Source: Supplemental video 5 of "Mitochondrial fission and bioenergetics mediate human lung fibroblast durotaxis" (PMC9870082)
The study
The authors culture primary human lung fibroblasts from donor lungs on collagen-coated polyacrylamide gels, either uniformly soft or stiff or with a stiffness gradient like that of fibrotic lung, and ask how mitochondria and energy supply relate to cell migration on them.

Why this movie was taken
It is one of four movies (4 to 7) tracking single fibroblasts on gradient gels with or without 2-deoxyglucose (2-DG, a glycolysis inhibitor) or oligomycin A (an ATP synthase inhibitor). The caption does not name the condition; from the order, this one is probably 2-DG, but it could be a control or oligomycin A. Single panel, greyscale transmitted light, with no fluorescent marker. The gradient direction is not marked. The paper gives 24 h for its basic single-cell tracking; the duration and frame interval of this movie are not stated, and no clock is printed. A white scale bar without a value is seen in the last frame.

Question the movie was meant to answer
How does a single lung fibroblast move and change shape on a stiffness gradient under this condition?

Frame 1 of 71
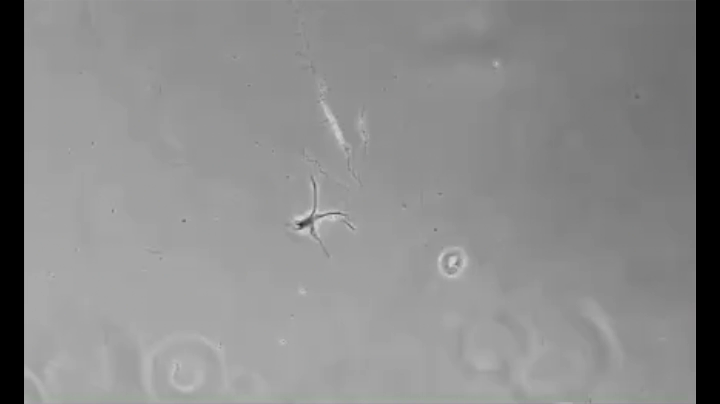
This lung fibroblast is attached but barely spread: a small, dense body extends several thin processes in different directions, with no broad lamellipodium to mark a clear front. A branched shape like this would fit weak adhesion or low actomyosin tension on a compliant patch, or a shortage of energy, but one frame cannot separate these, and the local stiffness and the drug are not known.

Fibroblasts normally grip collagen through integrins, push membrane outward by actin polymerisation, pull on adhesions with myosin II and then release the rear. Stiffer matrix resists that pull, which in other work strengthens adhesions and stress fibres and can bias movement toward stiffness (durotaxis). Actin turnover and myosin both spend ATP, supplied by glycolysis and by mitochondrial ATP synthase. If this is the 2-DG movie, glycolysis is blocked and the cell must lean on its mitochondria, so the test is whether it can still polarise and travel.

Nearby, a second fibroblast is stretched into a long spindle with fine, beaded tails, so cells on the same gel are already differing in shape. The tails may be retraction fibres or thin protrusions. The round, bright-ringed object further off is probably a poorly attached cell or one out of focus.

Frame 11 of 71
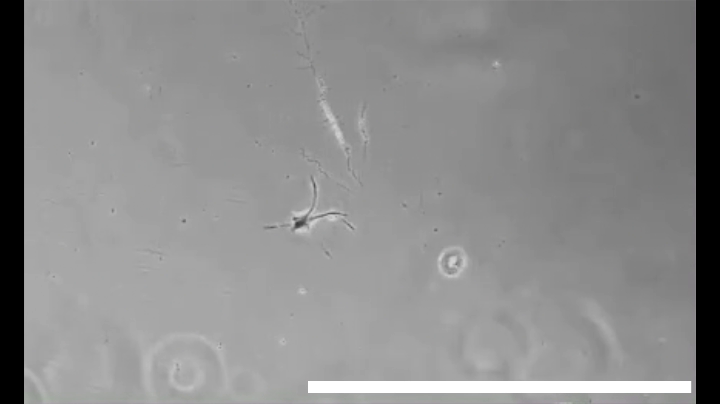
The fibroblast is remodelling its arms: it sends a new thin process out on the side of the body that had only a stub, while the arm on the far, lower side thins near its base until only its outer end is clearly visible. Growing one arm while losing the opposite one is how a cell can begin to polarise. Actin polymerisation, probably with microtubule support, would drive the new arm. The old arm's tip seems to stay put as its base thins, which suggests an adhesion that outlasted the cytoplasm draining back, perhaps leaving a retraction fibre or a detached fragment.

The body has hardly travelled, but the junction of the arms has drawn in toward the new process, so some traction is probably acting. The two other long arms still hold their tips in place and may be resisting movement. Whatever the drug, this cell still has enough ATP to extend and withdraw processes. The neighbouring spindle cell barely changes.

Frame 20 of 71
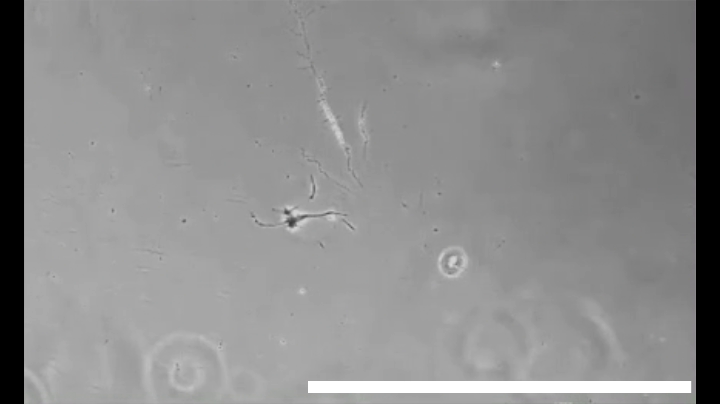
The fibroblast is becoming polarised by losing a second arm: the upper arm thins next to the body and then parts, leaving its outer piece where it was. The body end pulls back into a knob with short spikes, one of which points back toward the stranded piece, so a thread too thin to see may still join them. Tension probably broke or drained the arm while its tip stayed stuck to the collagen, which would mean that rear release is failing at adhesions. The movie only steps between a few separate images here, so it cannot show whether the parting was sudden. The older lower remnant has shrunk and lies slightly nearer the cell.

The opposite, leading process first thins and falters, then regrows longer, with a curved, beaded tip. The body shifts toward it by about a third of its own length, and the remaining long arm straightens behind as a tail. Protrusion and pulling therefore continue, but without a broad lamellipodium and with little net travel. Neither drug effect nor durotaxis can be judged from this.

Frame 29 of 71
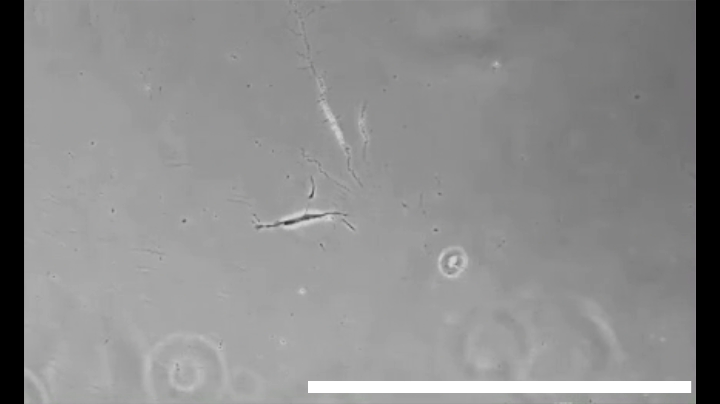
The fibroblast switches from a branched shape to a bipolar spindle. At first the left-hand process breaks into beads and its curved tip fades, while the spiky knob left by the lost upper arm persists. Then the knob merges into the body, the left process thickens and straightens, and the body lengthens into the opposite arm.

Both ends stay close to where they were, so the cell is probably being drawn taut between two adhesion sites, with actomyosin tension and microtubules aligning along that line. Cytoplasm flowing from the knob and compact body into the arms could explain the thickening without much cell growth.

Calling one arm the leading process and the other a tail now looks premature: the body mass spreads back along the axis rather than advancing. A faint thread also reaches from the body toward the upper fragment, so that arm may not have separated completely, and its remnant remains stuck. The cell can still reorganise its whole shape, but it has not yet shown sustained migration; the change falls between two successive images, so how fast it happened is unknown.

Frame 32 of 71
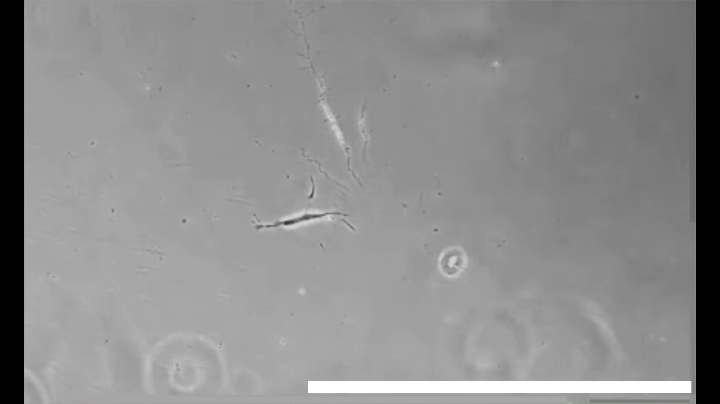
The fibroblast shows no visible change: it keeps its bipolar spindle shape, both arm tips stay in place, and the faint thread still reaches the stranded upper fragment. This should not be read as the cell stalling or running out of ATP. Its fine beads and the neighbouring spindle cell also look identical, because each image of this movie is held for several frames, so no biological time has passed.

So far the cell could reshape itself and pull in or lose arms, but its body travelled little and pieces of its arms stayed behind. That fits a cell held between adhesions, with protrusion and contraction not yet converted into directed migration. Whether this reflects 2-DG, local stiffness or ordinary variation between cells cannot be decided from one cell without a control.

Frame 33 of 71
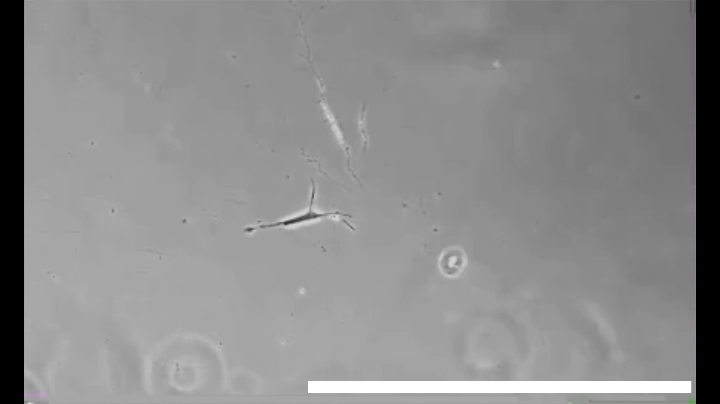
The fibroblast is branched again, with three arms: the upper fragment is joined to the body by a continuous, straightened process, and the left arm reaches further out, ending in a dense, swollen tip. The faint thread seen earlier was therefore probably a live membrane tether, and the fragment had not been detached. Cytoplasm could have flowed back along the tether while its outer end stayed stuck to the collagen. Fusion of a truly severed piece is possible but less likely. The straightened arm and the pointed junction where it meets the body suggest renewed tension, probably from actomyosin.

Growth of the left arm points to continued actin-driven protrusion, yet the body hardly advances. Refilling an old arm adds a third pull across the spindle's axis, which would work against steady polarity.

The refilling falls between two successive images, like every other change in this movie, so its speed cannot be judged.

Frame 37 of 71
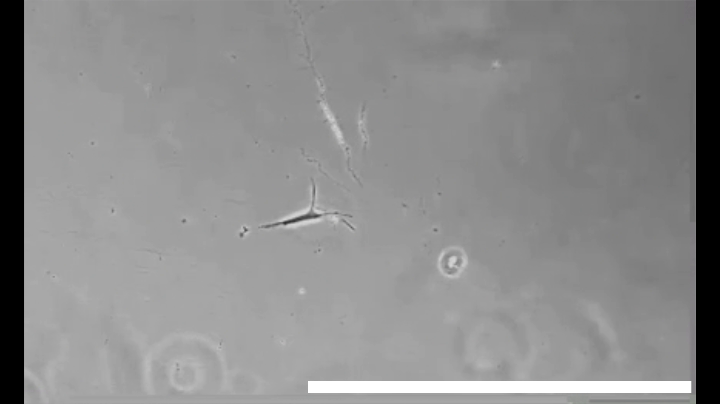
The fibroblast gives up its left arm's outer reach: the shaft draws back to a tapered point, while the swollen tip stays out on the collagen as a small, broken-up cluster with no visible link to the cell. Probably actomyosin pull and cytoplasm draining inward thinned the neck while the tip's adhesions held. After the upper arm refilled along a hidden thread, though, I would not call this tip severed; an invisible tether may remain.

The upper arm meanwhile becomes more even and broadens at its base, which fits cytoplasm moving into it, and a faint second branch seems to emerge beside the right arm. The body stays put, so the left arm's extension in my last note was a short-lived probe rather than a lasting front. The cell still redistributes its contents among arms without advancing.

The change comes in one step after near-identical images, so its rate is unknown, and the drug's role remains undecided.

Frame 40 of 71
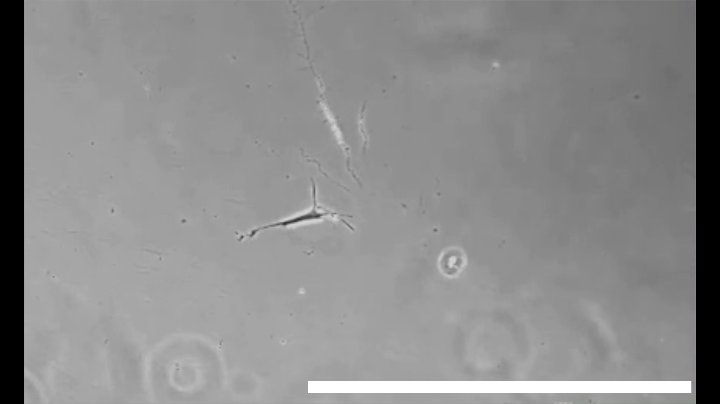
The fibroblast re-extends its left arm along the path it had just left: a thin shaft again runs continuously out to a dense knob, with small pieces still lying just beyond it. The shaft recovers only part of its former reach, and the knob sits just inside the place where the swollen tip had been. My reading of that extension as a short-lived probe was still too hasty, since the cell is using the same track again. As with the upper arm, refilling along a hidden tether would explain the reconnection. Fresh actin-driven growth over collagen where old adhesions or membrane remain is also possible, and the knob could be cytoplasm moving outward or membrane gathered at a sticking point.

The upper arm slims while keeping its tip in place, so some of its contents may be draining back as the left arm refills. A fine side branch beside the right arm is now clearer. The body stays near the junction of the arms, so the cell still has the energy to protrude but remains held among competing anchors. The refilling appears in one step after an unchanged image, so its true speed is unknown.

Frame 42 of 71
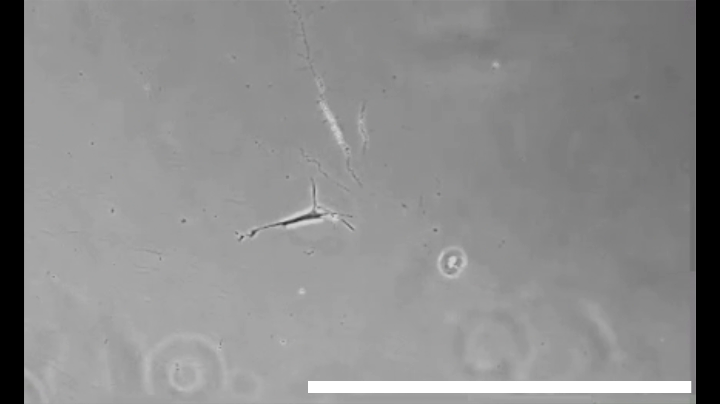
The fibroblast shows no visible change: the left arm still runs unbroken to its dense knob, the upper arm and the forked right side keep their shapes, and the body sits at the same junction. Even the small remnant below the cell and the neighbouring spindle cell look identical, so this is probably the same held image, with little or no biological time passing. It therefore says nothing about whether the refilled left arm is stable, and it should not be read as the cell pausing or as an effect of the drug.

The open question is still whether the left arm's reconnection leads to traction. If its tip is gripping the collagen, the body should shift toward it or the upper and right arms should thin and release. If the arm drains again, that would favour cytoplasm moving back and forth between fixed anchors without net migration.

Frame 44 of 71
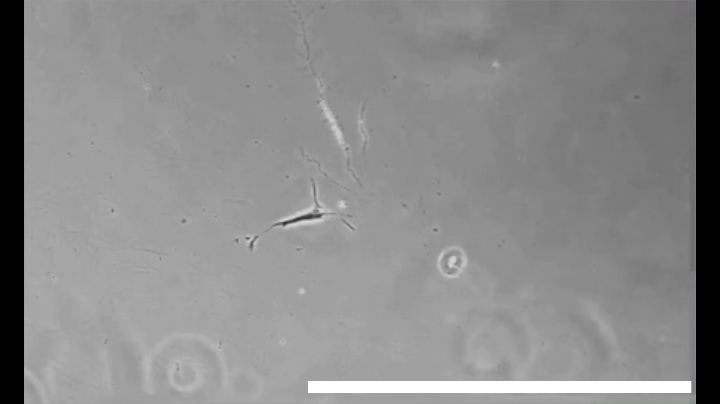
The fibroblast drains its left arm a second time. The shaft thins to a fine thread, the body looks slightly thicker, as if cytoplasm had flowed back into it, and the cell does not advance. This favours the second outcome I set out: contents moving back and forth without net migration. The visible thread also supports a surviving membrane tether as the route for refilling, although new actin-driven growth could still contribute. The left arm's outer end is not a fixed anchor, however: its dense knob now lies about half a body length to one side of where it was and points away from the old track, so it has been dragged, has let go, or is growing on a new heading. The loose remnant below the cell moves by a similar amount.

The right arm is draining too. Its middle thins to a faint line while its outer end stays as a dark piece in its old position. The upper arm curves at its base and narrows where it meets the body, suggesting less tension along it. Contraction is therefore probably drawing cytoplasm inward from both ends, and only some tips hold firm. These changes again follow a held image, so their rate and any drug effect remain unknown.

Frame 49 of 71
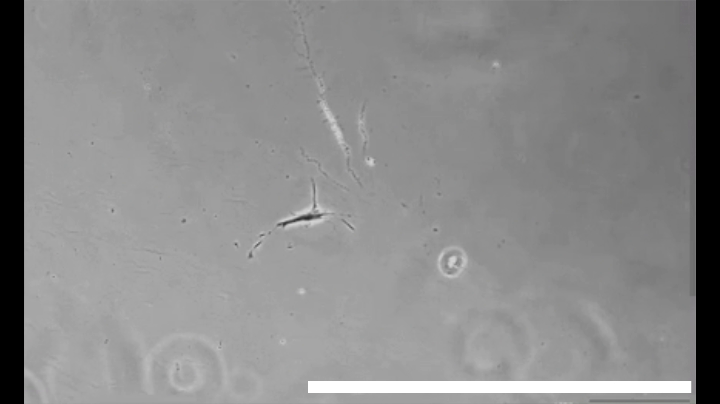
The fibroblast withdraws at both ends of its axis. On the left, the body's tapered end pulls back to a blunt, dark tip, and the thread and knob beyond it become a curved row of separate beads. The outermost bead lies further from the cell than the old knob, by about half a body length, so this arm seems to have reached outward before it broke up, and it is too early to call its end a firm grip. Beading fits pearling, in which a thin membrane tube with little cytoskeletal support breaks into swellings under tension; a sudden rise in tension does this to pure membrane tubes and is proposed to start migrasomes on retraction fibres [PMC9950420]. Severing into fragments would look much the same, and as this arm has refilled before, I would not call it lost.

On the right, the arm now stops well short of its old reach, and a small bead stays exactly where its tip had been, with a clear gap between. This tip does seem to have stayed stuck while the arm drained. The upper arm straightens where it joins the body, so the slackness I inferred there was short-lived and tension has probably returned. The body does not advance. The small remnant below keeps sliding sideways, so it is only loosely held.

All this appears in one step after a held image, so its rate and any drug effect remain unknown.

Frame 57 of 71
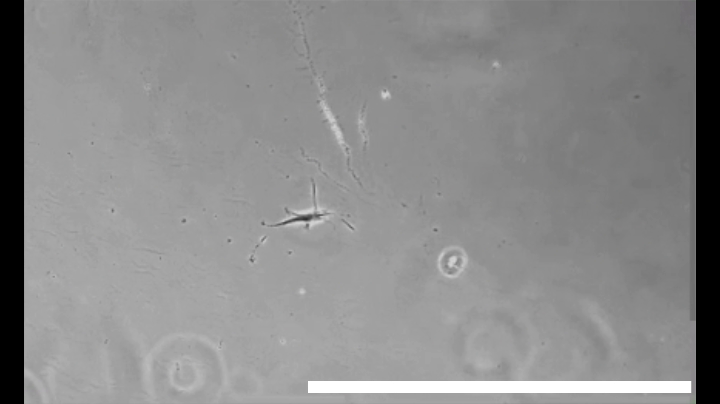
The fibroblast resumes protruding from its left side, but now leaves the old track. It first sends out a thin side branch from the upper left of the body and a short stub from the underside. Then its blunt left end lengthens into a tapered arm that bends away from the beaded row and ends in a small knob, while the side branch hooks and thickens at its tip. Probing in several directions at once suggests actin-driven protrusion without one dominant front.

The new heading weakens my idea that an old tether guides each refilling: this growth is probably fresh protrusion. The beads nearest the cell have gone and the outer ones stay on the collagen, so that piece now looks abandoned, though an invisible thread cannot be excluded.

The upper arm and the shortened right arm keep their positions, the bead at the old right tip has not moved, and the body barely moves, so anchorage probably still limits travel. The cell evidently retains enough ATP to build new processes, which does not identify the drug. The changes arrive in two steps between held images, so rates remain unknown.

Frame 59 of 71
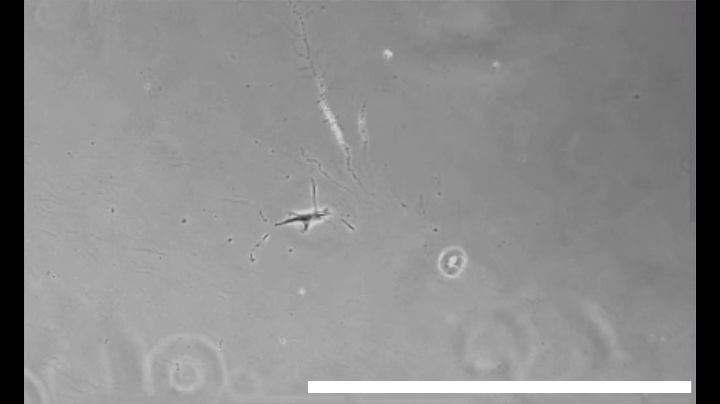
The fibroblast draws back the left arm it had just built and strengthens its underside process instead. The left arm shortens to a dark, blunt tip, and a short beaded strand now lies beyond it, running from near the old knob to collagen the arm had not visibly reached before. The arm probably turned and extended further, unseen, before contraction pulled cytoplasm inward while its tip stayed stuck. Stranding therefore happens on fresh ground too, so it looks like a general failure of these thin arms to release, not a peculiarity of the old track.

The hooked side branch shrinks to a small spike, while the underside stub lengthens and spreads at its base, as if membrane and actin were filling the angle with the body. A small bump also appears at the right end. The upper and right arms hold their place, so the cell keeps probing without visible net advance.

The change comes in one step after a held image, leaving its rate and any drug effect unknown.

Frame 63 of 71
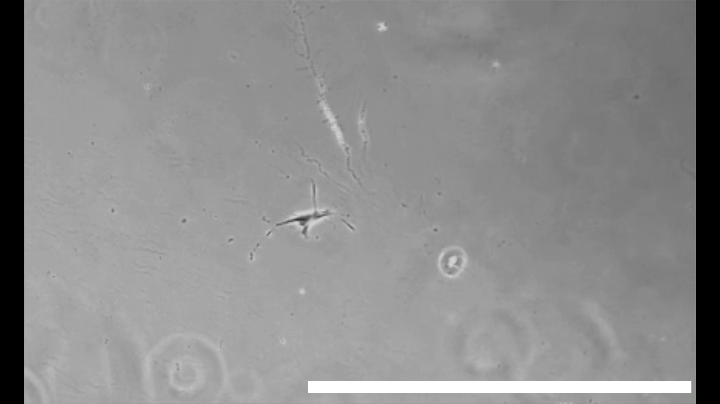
The fibroblast keeps probing from its underside while drawing in lesser protrusions. The underside process reaches further out, but it narrows and kinks where it leaves the body, so it looks like another thin arm rather than the spreading sheet I suggested at its base. The spike left by the side branch disappears, and the bump at the right end merges into a smoother taper, probably as contraction realigns the actin along the body.

The stranded strand breaks into shorter, more widely spaced beads, consistent with pearling. Its inner piece and the old knob's remnant both sit closer to the left arm's tip, which suggests elastic recoil or pull through invisible threads; calling the older piece abandoned was therefore premature. The loose remnant below the cell is gone from its place and a similar speck lies beside the underside process, perhaps the same piece carried there. The left arm's tip stays almost in place.

The upper arm still anchors the cell, while the shortened right arm shows no visible link to the bead left at its old tip. The body makes no clear advance. The change follows a held image, so its rate and any effect of the drug remain unknown.

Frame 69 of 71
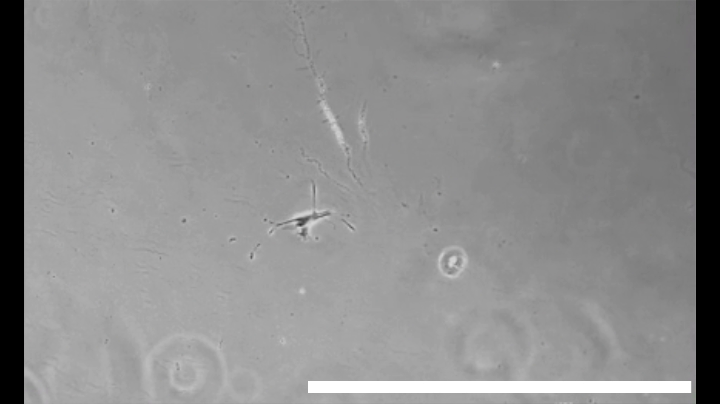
The fibroblast starts to draw its contents into a denser, rounder body: the left arm, until now a solid extension of the body, thins along its length while its tip stays in place, probably because contraction pulls cytoplasm inward. The right end also tightens to a single taper.

The underside process broadens instead of lengthening. It reaches no further, but its end widens into a small tuft with short spikes, and a faint, thin flap appears in the angle between it and the left arm. This looks like local actin-driven spreading with filopodia-like spikes, perhaps the start of a lamellipodium. It partly revives the spreading I withdrew in my last note, although the phase halo makes so thin an edge uncertain.

At the left end, the nearest stranded pieces now lie against the arm's tip, giving it a forked look, while the outermost piece of the row keeps its place. Inward recoil or pull through hidden threads fits, as would slight regrowth of the tip to meet them.

The upper arm still holds, and the body makes no clear advance. The cell can thus still build protrusions, but they have not become migration. The change comes in one step, leaving its rate unknown, and cannot identify the drug.

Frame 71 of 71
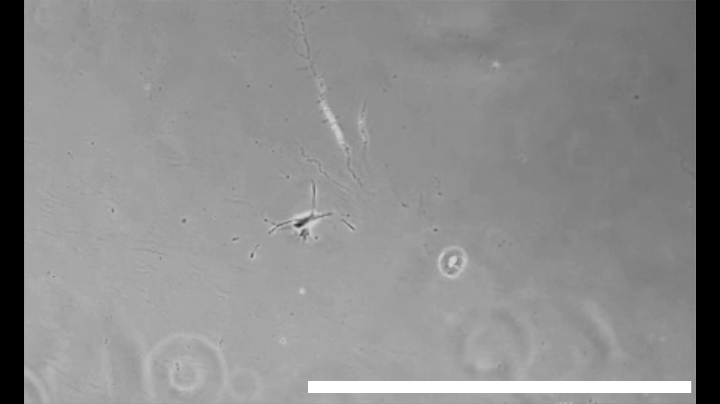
The fibroblast goes on gathering its contents into a compact, dark body while its left and right arms thin to slender processes, probably because contraction draws cytoplasm inward faster than the tips let go. At the left end, the lower stranded piece now joins the arm as a continuous prong and the upper one is nearly linked, making a clearer fork. This favours regrowth or refilling through hidden threads over simple recoil. The underside tuft splays into several short spikes, but its neck has faded, leaving it seemingly cut off from the body. The phase halo could hide a thin link, yet a developing lamellipodium now looks less likely.

The movie ends with the upper tip held, the right arm well short of the bead at its old tip, and little net travel: the body lies within about half its own length of where it began. This cell can still protrude and contract, but it neither releases its arms cleanly nor sustains one front. That could reflect 2-DG, local stiffness or normal cell variation; without a control, a known gradient direction or a time scale, this cell cannot decide.

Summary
This fibroblast repeatedly moves its contents among thin arms and strands pieces of them, so it changes shape without travelling. Actin-driven protrusion probably builds the arms, and myosin contraction probably draws them in. The 71 frames hold only about 19 different images, each shown for roughly four frames, and the real interval is unknown, so no change can be called fast or slow.

The cell begins branched (frame 1), extends a left arm and loses its lower one (frame 11), then drains its upper arm (frame 20) and becomes a spindle (frames 29 to 32). The upper arm then refills (frame 33). The left arm empties, refills and empties again (frames 37 to 49), and the right arm drains too, leaving a bead where its tip had been (frames 44 to 49). A new left arm grows on a different heading (frame 57). A small underside process grows and ends as a spiky tuft, seemingly cut off (frames 59 to 71), while the body contracts (frames 67 to 71).

The body shifts left by a little over half its length by frame 20, then returns. By frame 71 the cell is branched and compact again, close to where it started.

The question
The movie answers this partly. It shows clearly how this cell moves: it alternates between branched and spindle shapes, sends out thin arms in several directions, and makes little net advance. No broad lamellipodium forms, and no single front lasts. Incomplete release of some arm tips probably limits travel: the upper tip and the right tip's bead hardly move. Other pieces do not hold: the lower remnant and the left arm's outer end each shift by a body length or more between frames 33 and 49.

Two companion movies, 4 and 6, show that cells in this series can travel: each moves steadily along its long axis, by about 15% of its scale bar's length, against at most about 3% here. The cell in movie 7 also has many arms and moves about 6%. The conditions, bar lengths and durations are unstated, so this does not say which drug, if any, holds this cell. The neighbouring spindle cell does not visibly move either.

The movie does not show durotaxis, because the gradient direction is unmarked, nor speed. Whether 2-DG, another condition, local stiffness or normal variation explains the behaviour cannot be decided without a labelled control.

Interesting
First, an arm that looks severed can refill: the upper one does by frame 33, after a faint thread ran from the body toward it in frames 25 to 32. Hidden membrane tethers may keep old anchors reusable. I am fairly confident for this arm, less so for the left one. A membrane dye with photobleaching of the outer piece would test continuity.

Second, retracting arms leave rows of beads (frames 49 to 57). These could be pearled membrane tubes, retraction fibres or early migrasomes; in other work a sudden rise in tension makes membrane tubes swell in this way, and tetraspanin-4 then stabilises the swellings [PMC9950420]. I am confident of the beading but not of its cause. Tetraspanin-4 and actin labelling, or electron microscopy, could separate the options.

Third, anchors differ within one cell: the upper tip and the right bead stay put while the left end wanders. Adhesions may turn over at different rates among the arms, perhaps because energy is short or stiffness varies, but this is a guess. Paxillin imaging with traction force microscopy and an ATP sensor, in control, 2-DG and oligomycin cells at matched stiffness, would test it.

